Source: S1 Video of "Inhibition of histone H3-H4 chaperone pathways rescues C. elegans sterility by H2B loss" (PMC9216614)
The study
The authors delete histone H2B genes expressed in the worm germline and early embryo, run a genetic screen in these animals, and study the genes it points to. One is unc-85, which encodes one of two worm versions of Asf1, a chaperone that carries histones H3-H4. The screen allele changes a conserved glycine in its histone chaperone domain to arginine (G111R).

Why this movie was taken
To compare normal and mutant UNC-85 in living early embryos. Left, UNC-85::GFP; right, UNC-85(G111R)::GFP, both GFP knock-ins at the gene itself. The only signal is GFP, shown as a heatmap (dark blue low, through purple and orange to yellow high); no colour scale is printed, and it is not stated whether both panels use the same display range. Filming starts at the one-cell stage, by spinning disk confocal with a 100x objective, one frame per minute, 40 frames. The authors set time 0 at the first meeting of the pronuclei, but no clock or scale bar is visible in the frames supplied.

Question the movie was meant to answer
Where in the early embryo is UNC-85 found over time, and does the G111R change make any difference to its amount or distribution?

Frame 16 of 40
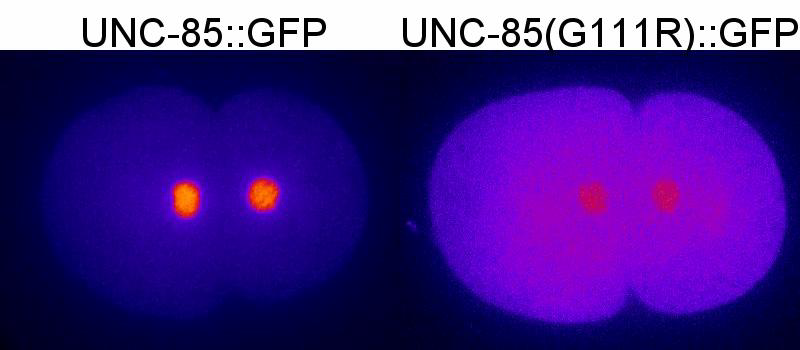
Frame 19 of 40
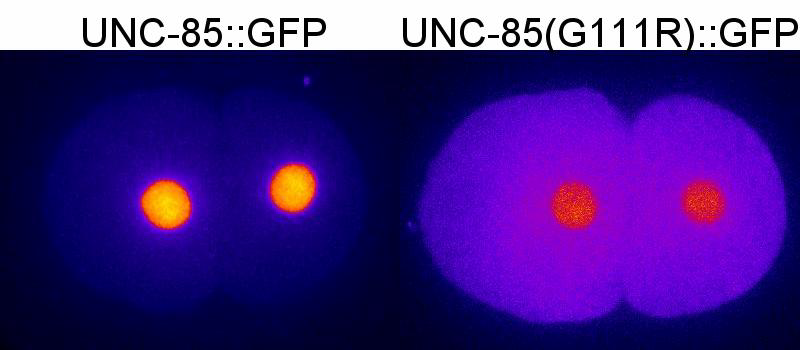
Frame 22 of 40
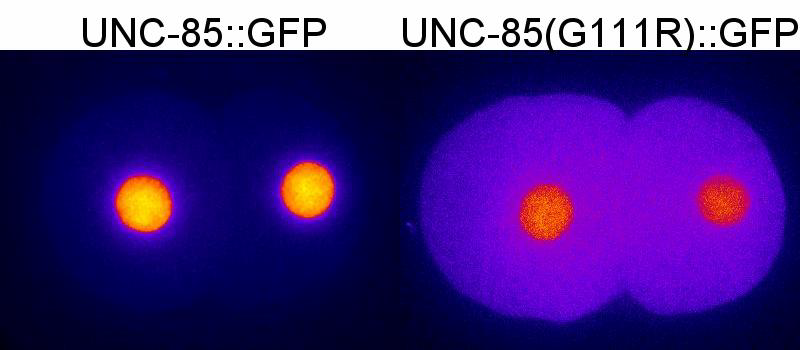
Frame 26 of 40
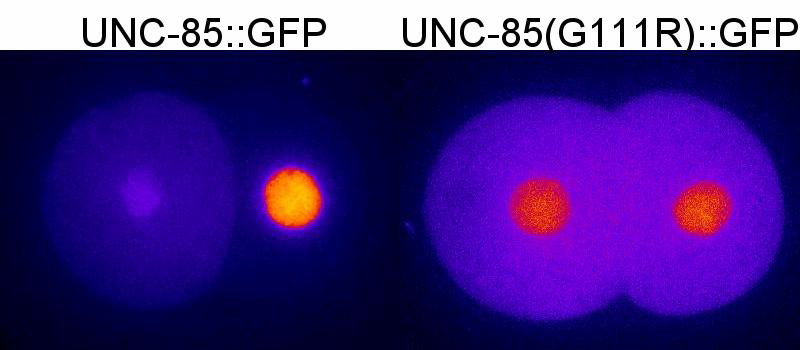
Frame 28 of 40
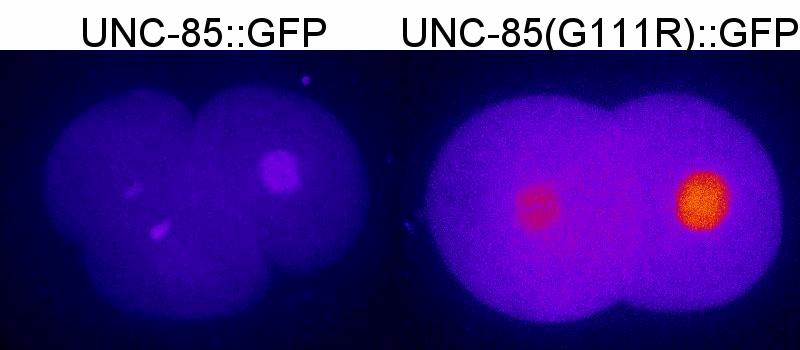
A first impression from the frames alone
UNC-85 returns to bar-shaped chromosome sets before nuclei round up, and G111R weakens this first step. Seen: wild-type signal appears on narrow bars while furrows are still ingressing and climbs steeply within a minute, in three divisions. Mutant bars at equivalent stages are barely above cytoplasm. Known: Asf1 carries H3-H4, and worm embryos start S phase almost at once after mitosis. Inference: either UNC-85 binds late-mitotic chromatin before import is established, or it enters very fast through re-forming envelopes. The mutant deficit at the bar stage, before much swelling, suggests that histone or chromatin binding may contribute, not only slow bulk import. Display scaling and one-minute sampling limit the claim.

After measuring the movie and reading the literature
Histone chaperone refills nuclei right after chromosomes separate
In one normal worm embryo the histone carrier UNC-85 came back to the separated chromosome sets while they were still bar-shaped in all three divisions filmed; in one G111R embryo it came back much more weakly, but no more weakly at this step than later, which fits ordinary refilling of new nuclei, although the cause was not tested.

UNC-85, a worm Asf1, fills interphase nuclei, disperses when the envelope opens, and returns soon after the chromosomes separate. The first reader noted that it returns while the sets are bar-shaped and that G111R is weak at this step. Both are real, in one embryo per genotype.

What was not tested comes first. The movie has no envelope marker, neutral import reporter or sub-minute sampling, so whether the bars are bound chromatin or newly closed nuclei is inferred.

Seen: after inverting the heatmap to a linear index, normal bars appear in 3 of 3 divisions. In the zygote nothing is there at frame 13; at frame 14 the sets are 1.7-1.9 times cytoplasm, one minute later 3.9, and round only at frame 16. AB and P1 repeat this. Mutant bars are present in 3 of 3 but weak: about 1.4 in the zygote's second frame, against a floor near 1.1. The panels probably differ about three-fold in display gain, so ratios, not colours, should be compared.

Inferred: these are most likely nuclei refilling before they round. In the zygote the metaphase plate is a dark slit rather than a bright band. In published zygotes the envelope closes around the start of furrowing and a neutral reporter enters about 40 s later (PMC9296133), when UNC-85 appears. The labelled area soon exceeds anaphase chromatin, and H3 rises on similar bars. Against this, the first-frame area is close to chromatin size.

Is the mutant deficit special to the bars? Matched on first appearance, 0 of 3 divisions show a larger deficit there. Mutant enrichment as a share of normal starts at 0.18, 0.56 and 0.25 in zygote, AB and P1, and settles at 0.10-0.13; with the noise floor removed the zygote starts at 0.11, equal to later. Two cautions: first-frame mutant values are close to noise, and a one-frame alignment error would give 0.05 in the zygote and P1. The rise curves agree in shape only in the zygote; AB and P1 mutants fill proportionally earlier. So the bar stage gives no evidence for a separate binding step, but cannot rule one out.

The paper plots the interphase deficit at three times with intact nuclei; neither its text nor the figures I opened (1, 2, 4, S2, S5-S8) shows the return. NASP in flies disperses likewise in mitosis, and MCM-3 loads on worm anaphase chromosomes. What is left as new is a small descriptive time course for UNC-85.

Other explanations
(a) Binding to late-anaphase chromatin before import, as MCM-3 does (PMC4521082): about 15%. For: bar shape, first-frame area near chromatin size. Against: absent at frame 13, timing matches published import, area soon exceeds chromatin. Untested directly.
(b) G111R selectively weakens an early chromatin/histone-binding step: about 8%. Against: 0 of 3 divisions show a larger first-frame deficit when matched on first appearance. For: a one-frame alignment error would produce one in 2 of 3, so it is not excluded.
(c) G111R weakens histone binding, and thereby import or retention, at all stages: compatible with the main explanation and with the paper's simulation. The movie cannot tell import from retention.
(d) Display artefact: rejected for the deficit (ratios keep their pattern with backgrounds from 0 to 11, zygote), but unequal gain exaggerates the mutant's cytoplasm to the eye.
(e) General slowing: mutant AB division is about 3 frames later, but the post-anaphase rise is not slower in fractional terms, so delay alone does not explain the amplitude.

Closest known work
Nearest: PMC9296133 (opened), GFP:NLS and LEM-2 timing at mitotic exit of the C. elegans zygote. Same stage and timing relative to the furrow; neutral cargo rather than Asf1.
PMC9216614 (source, opened): same proteins and interphase deficit; no mitotic-exit time course.
PMC4521082 (opened): MCM-3 loads on anaphase chromosomes, CDC-45 as the envelope forms; replication proteins, same stage.
PMC13148224 (passages): the H3 chaperone NASP in fly embryos disperses at envelope breakdown and is nuclear in interphase.
PMC6166134 (passages): human ASF1A predominantly nuclear; no mitotic-exit kinetics in what I read.
PMC10668030 (passages): envelope sealing and NLS import in worm zygotes.
Left as new: only the UNC-85-specific time course (release, plate exclusion, return on bars, and the G111R ratio through it), from one embryo each. Ten searches found no live Asf1 mitotic-exit study; they cover titles and abstracts in PubMed Central only.

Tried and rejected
Close-ring N/C (24-34 px) gave a false mutant/wild-type ratio near 0.5 at interphase because the ring lay in nuclear glow; replaced by distant cytoplasm. Peak-based ratios are biased up near the floor, so they were repeated with floor subtraction and with a fixed disc. My earlier statement that the two rise curves nearly overlap holds for the zygote only and is withdrawn for AB and P1. P1 in a check was aligned one frame late; corrected in a check. UNC-85 leading or lagging H3: no order claimed, because separation and minutes disagree. Automated blob detection included glow and was replaced.

